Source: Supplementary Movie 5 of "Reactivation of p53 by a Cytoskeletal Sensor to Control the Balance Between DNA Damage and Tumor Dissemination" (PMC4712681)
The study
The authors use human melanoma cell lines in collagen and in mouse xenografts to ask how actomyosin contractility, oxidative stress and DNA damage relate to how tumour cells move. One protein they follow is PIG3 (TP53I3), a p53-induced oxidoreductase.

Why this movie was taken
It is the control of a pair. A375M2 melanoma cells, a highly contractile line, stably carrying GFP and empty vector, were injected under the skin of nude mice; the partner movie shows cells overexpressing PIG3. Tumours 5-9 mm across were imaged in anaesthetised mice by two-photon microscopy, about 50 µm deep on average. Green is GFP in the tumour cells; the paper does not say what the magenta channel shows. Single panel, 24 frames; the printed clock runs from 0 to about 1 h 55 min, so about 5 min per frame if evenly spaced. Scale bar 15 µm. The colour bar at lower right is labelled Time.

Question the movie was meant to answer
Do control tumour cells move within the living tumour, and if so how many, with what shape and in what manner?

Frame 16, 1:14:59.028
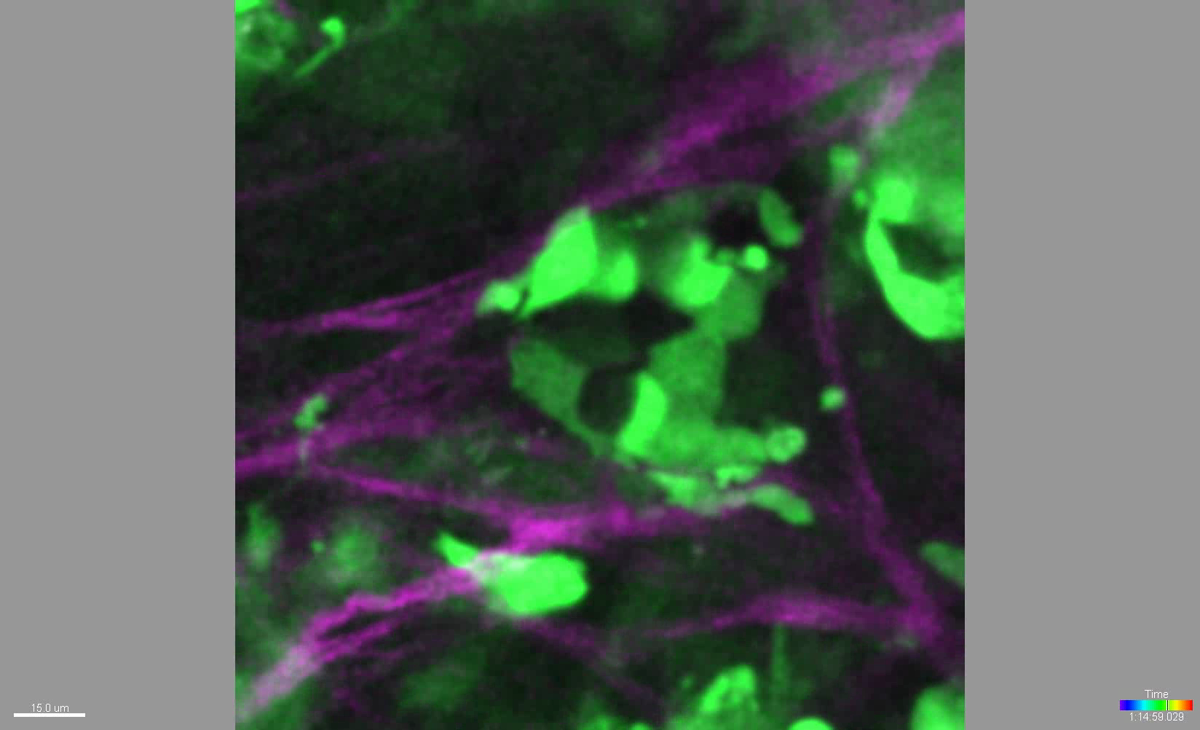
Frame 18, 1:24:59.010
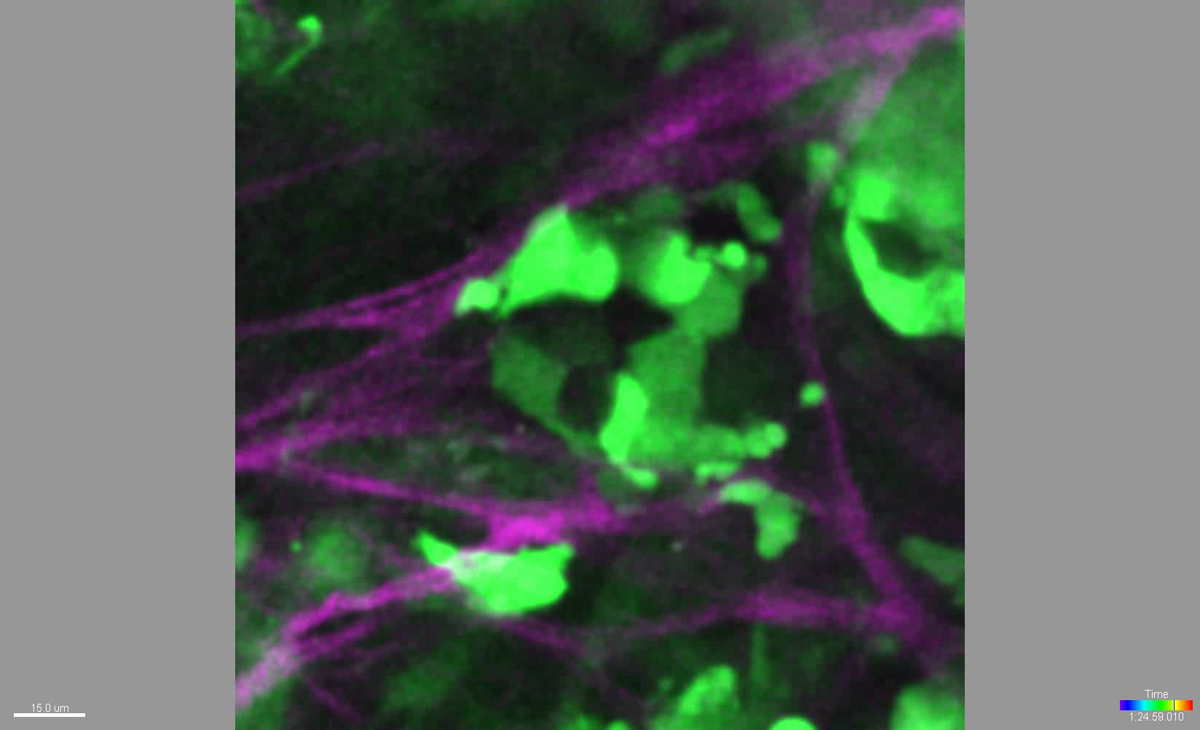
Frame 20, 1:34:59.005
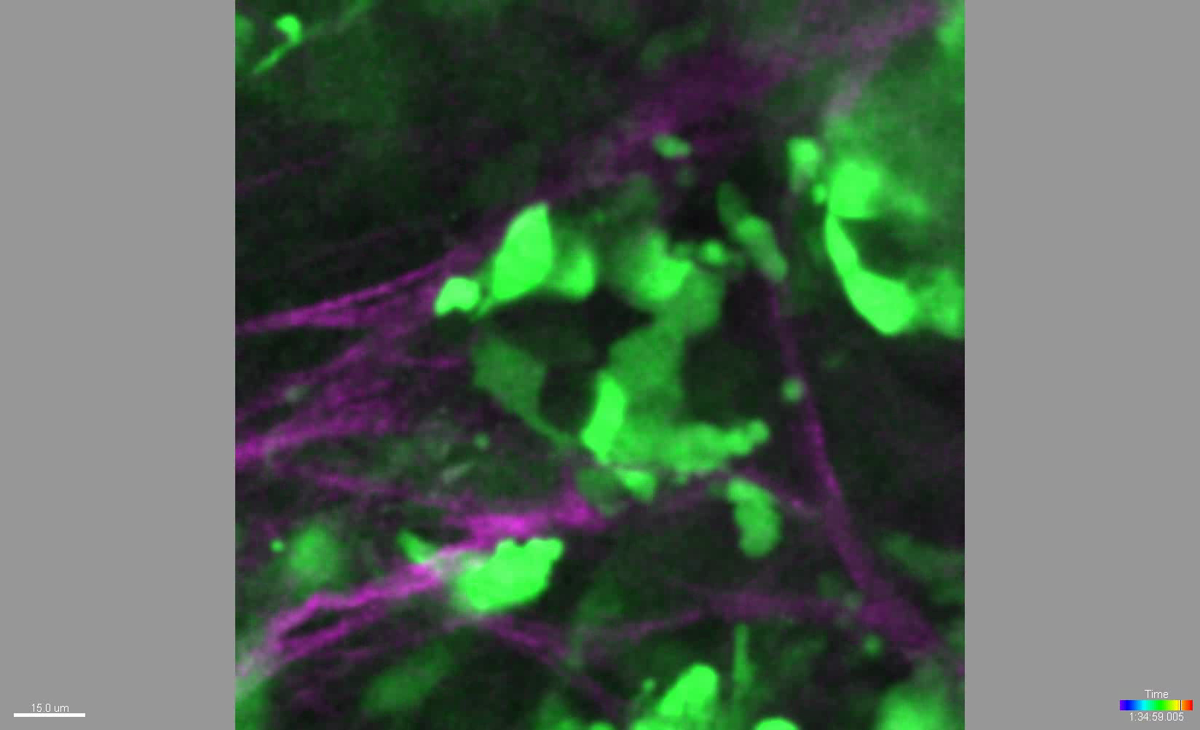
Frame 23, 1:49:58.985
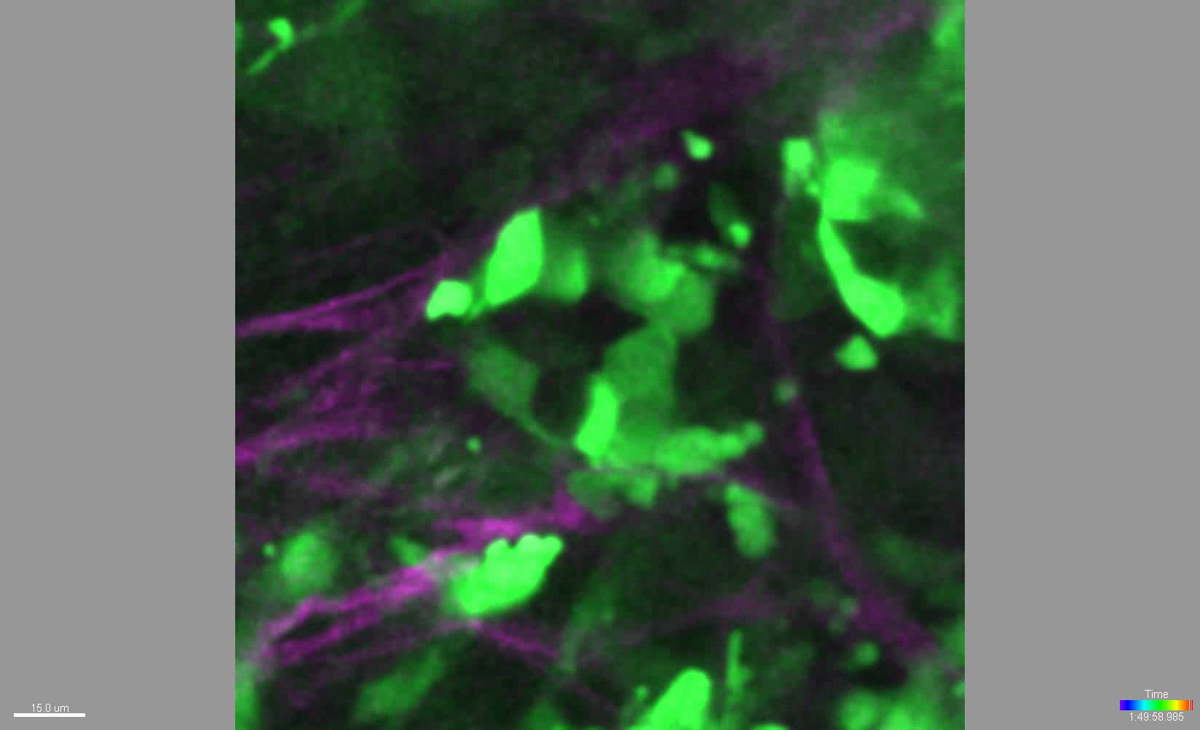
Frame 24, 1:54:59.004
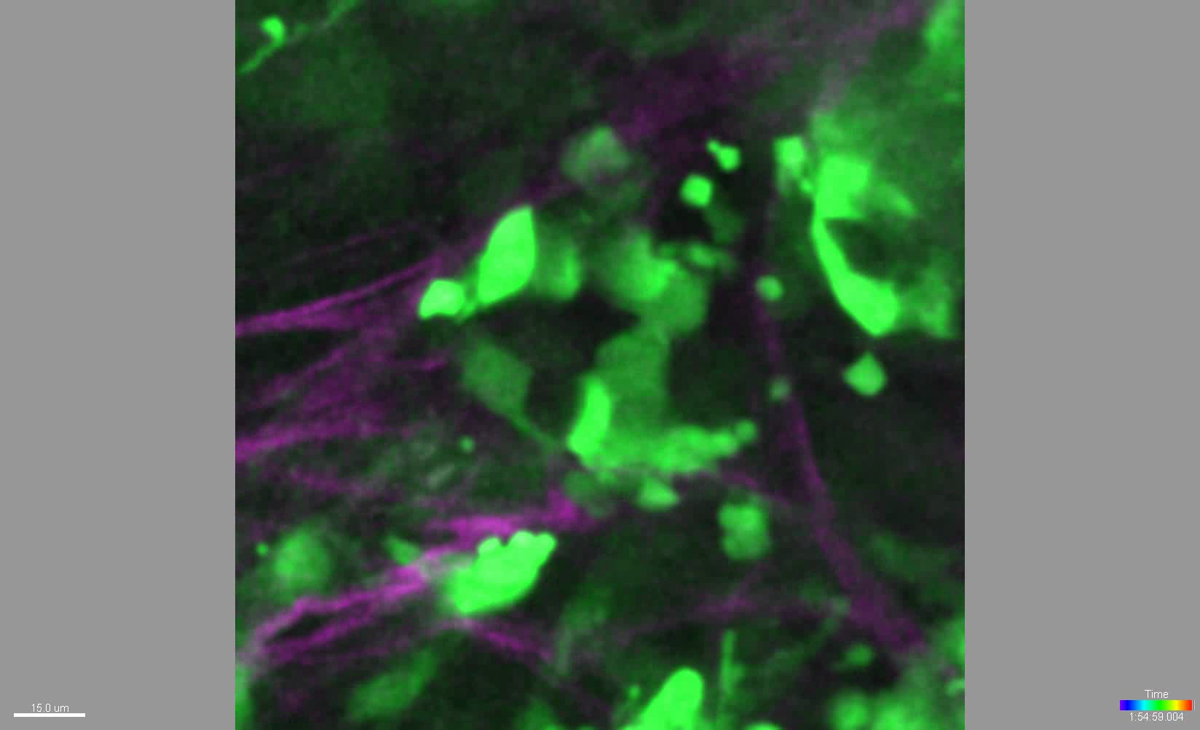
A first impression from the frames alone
Successive small GFP-positive bodies leave by one exit route, like a slow file. Seen: one body leaves the gap rim and crosses the bordering fibre (frames 19-22). A smaller one appears in the gap (frame 22), moves along the same rim (23) and lies on the fibre (24), while another body occupies its starting place in frame 24. The earlier traveller (frames 8-16) also faded at this rim. Inference: a reused low-resistance path, perhaps loose matrix, a perivascular space or a track opened by the first body. Streaming along shared paths is known in other tumours, but this rests on only two or three bodies, with gaps between frames.

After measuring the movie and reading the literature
A few tumour cells share one path
In one field of a living melanoma graft, two small green bodies take the same route over a fibre and a third reaches its start, an example of the "streaming" that the source paper already counts and that was filmed in breast tumours in 2005.

First, what could not be tested: there are no z-stacks, no vessel or host-cell label and no second control field, so identity, depth and cause stay open.

The motion itself is real. Of five tracked bodies in one field, two share the rim-to-fibre stretch. Body A leaves the rim at frame 19, is across the bordering fibre at 21 and travels 44 µm in 25 min. Body B appears in the gap at 22, is on the rim at 23 and on the fibre at 24, at 2.1 and 2.9 µm/min. Where their tracks can be compared, B lies 2.0 and 3.0 µm from A's path; its first point lies before A's first tracked position. Body D then comes within 0.7 µm of the place B had held. Residual drift is at most 0.6 µm on three landmarks.

Several measurements narrow this. Only A is seen to cross completely. C runs 3.4-10.5 µm off the path. E covers only the approach and fades during a focus change, and E and A may be one body. A, B and D are certainly separate, being present together in frame 24. None is seen to leave the nest: E and D enter from outside it. A random heading matches B to the path in 3.8% of trials, for a pair chosen after viewing. Half of the detected events (23 of 46) lie away from the path, many at a refocus.

The best explanation is amoeboid streaming of tumour cells on a local shared path, about 70%. Brightness fits tumour cells. Sections of 4-6 µm in frame 23 are small, but stationary green profiles range from about 4 to 19 µm, so size does not settle identity. Fragments or GFP-loaded host cells remain possible. The low-resistance path is an untested inference.

The partner movie shows no chain, but only 27 of 60 implanted bodies were found there, so it is not a useful negative.

The source paper already defines cells following the same paths as streaming and counts it in these tumours. Figure 7A prints this very field with the early traveller in three colours; the later file is not shown, and B and D are recorded too briefly for the paper's 20-min rule. In 2005, live mammary tumours already showed that motile cells often followed the same path, with an easy route or a chemical relay proposed (PMC1159039). What is left is one measured example of known behaviour.

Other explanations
1. Tumour fragments or host phagocytes carrying GFP, about 20%. For: compact sections measured 4.1-6.3 µm for C, B and A in frame 23, against 13.5-18.7 µm for the larger green profiles (some of them merged cells); but other stationary profiles are also 4-9 µm. Against: bright GFP like tumour cells. Not separable here.
2. Fewer bodies: E and A may be one body that paused at the rim (faint arc, frames 16-18), about 40%. This can be true together with streaming. A, B and D are separate, present together in frame 24.
3. Drift alone: rejected, residual at most 0.6 µm against 25-44 µm moved. Focus change explains some of the fading but not these displacements.
4. Passive carriage or crawling in a vessel, about 10%: too slow for blood flow; slow drag not excluded.
5. Chance overlap of A and B, about 10%: 3.8% by free rotation, with the choice made after viewing.
Rivals overlap, so the figures do not sum to one.

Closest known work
Nearest: PMC1159039 (opened), two-photon imaging of mammary tumours with collagen signal: "motile cells often followed the same path", perhaps "physically favorable (i.e. lack of ECM blocking cell movement)" or chemotactic relay. Same behaviour and same inference; differs in tumour type. Left as new: only this instance, with its timing and positions, in a melanoma graft.
PMC4712681 (source, opened): streaming defined and counted in these tumours.
PMC10584351 (opened): individual and streaming amoeboid movement at the edge of pancreatic grafts.
PMC4651903, PMC7575593, PMC6176993: opened by keyword, no match for streaming or same path. PMC3908591 (multicellular streaming in breast tumours, title from memory) is not in the open collection.

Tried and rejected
Drift as the cause. An exit from the nest: E and D enter from outside. A five-body file: C is off the path and E and A may be one. Movie 6 as a clean negative. The 23/46 event fraction as a test: circular. Colour ratio as an identity test: cannot separate tumour cells from fragments or phagocytes. Size as an identity test: stationary profiles span 3.6-18.7 µm in frame 23, so small size decides nothing.

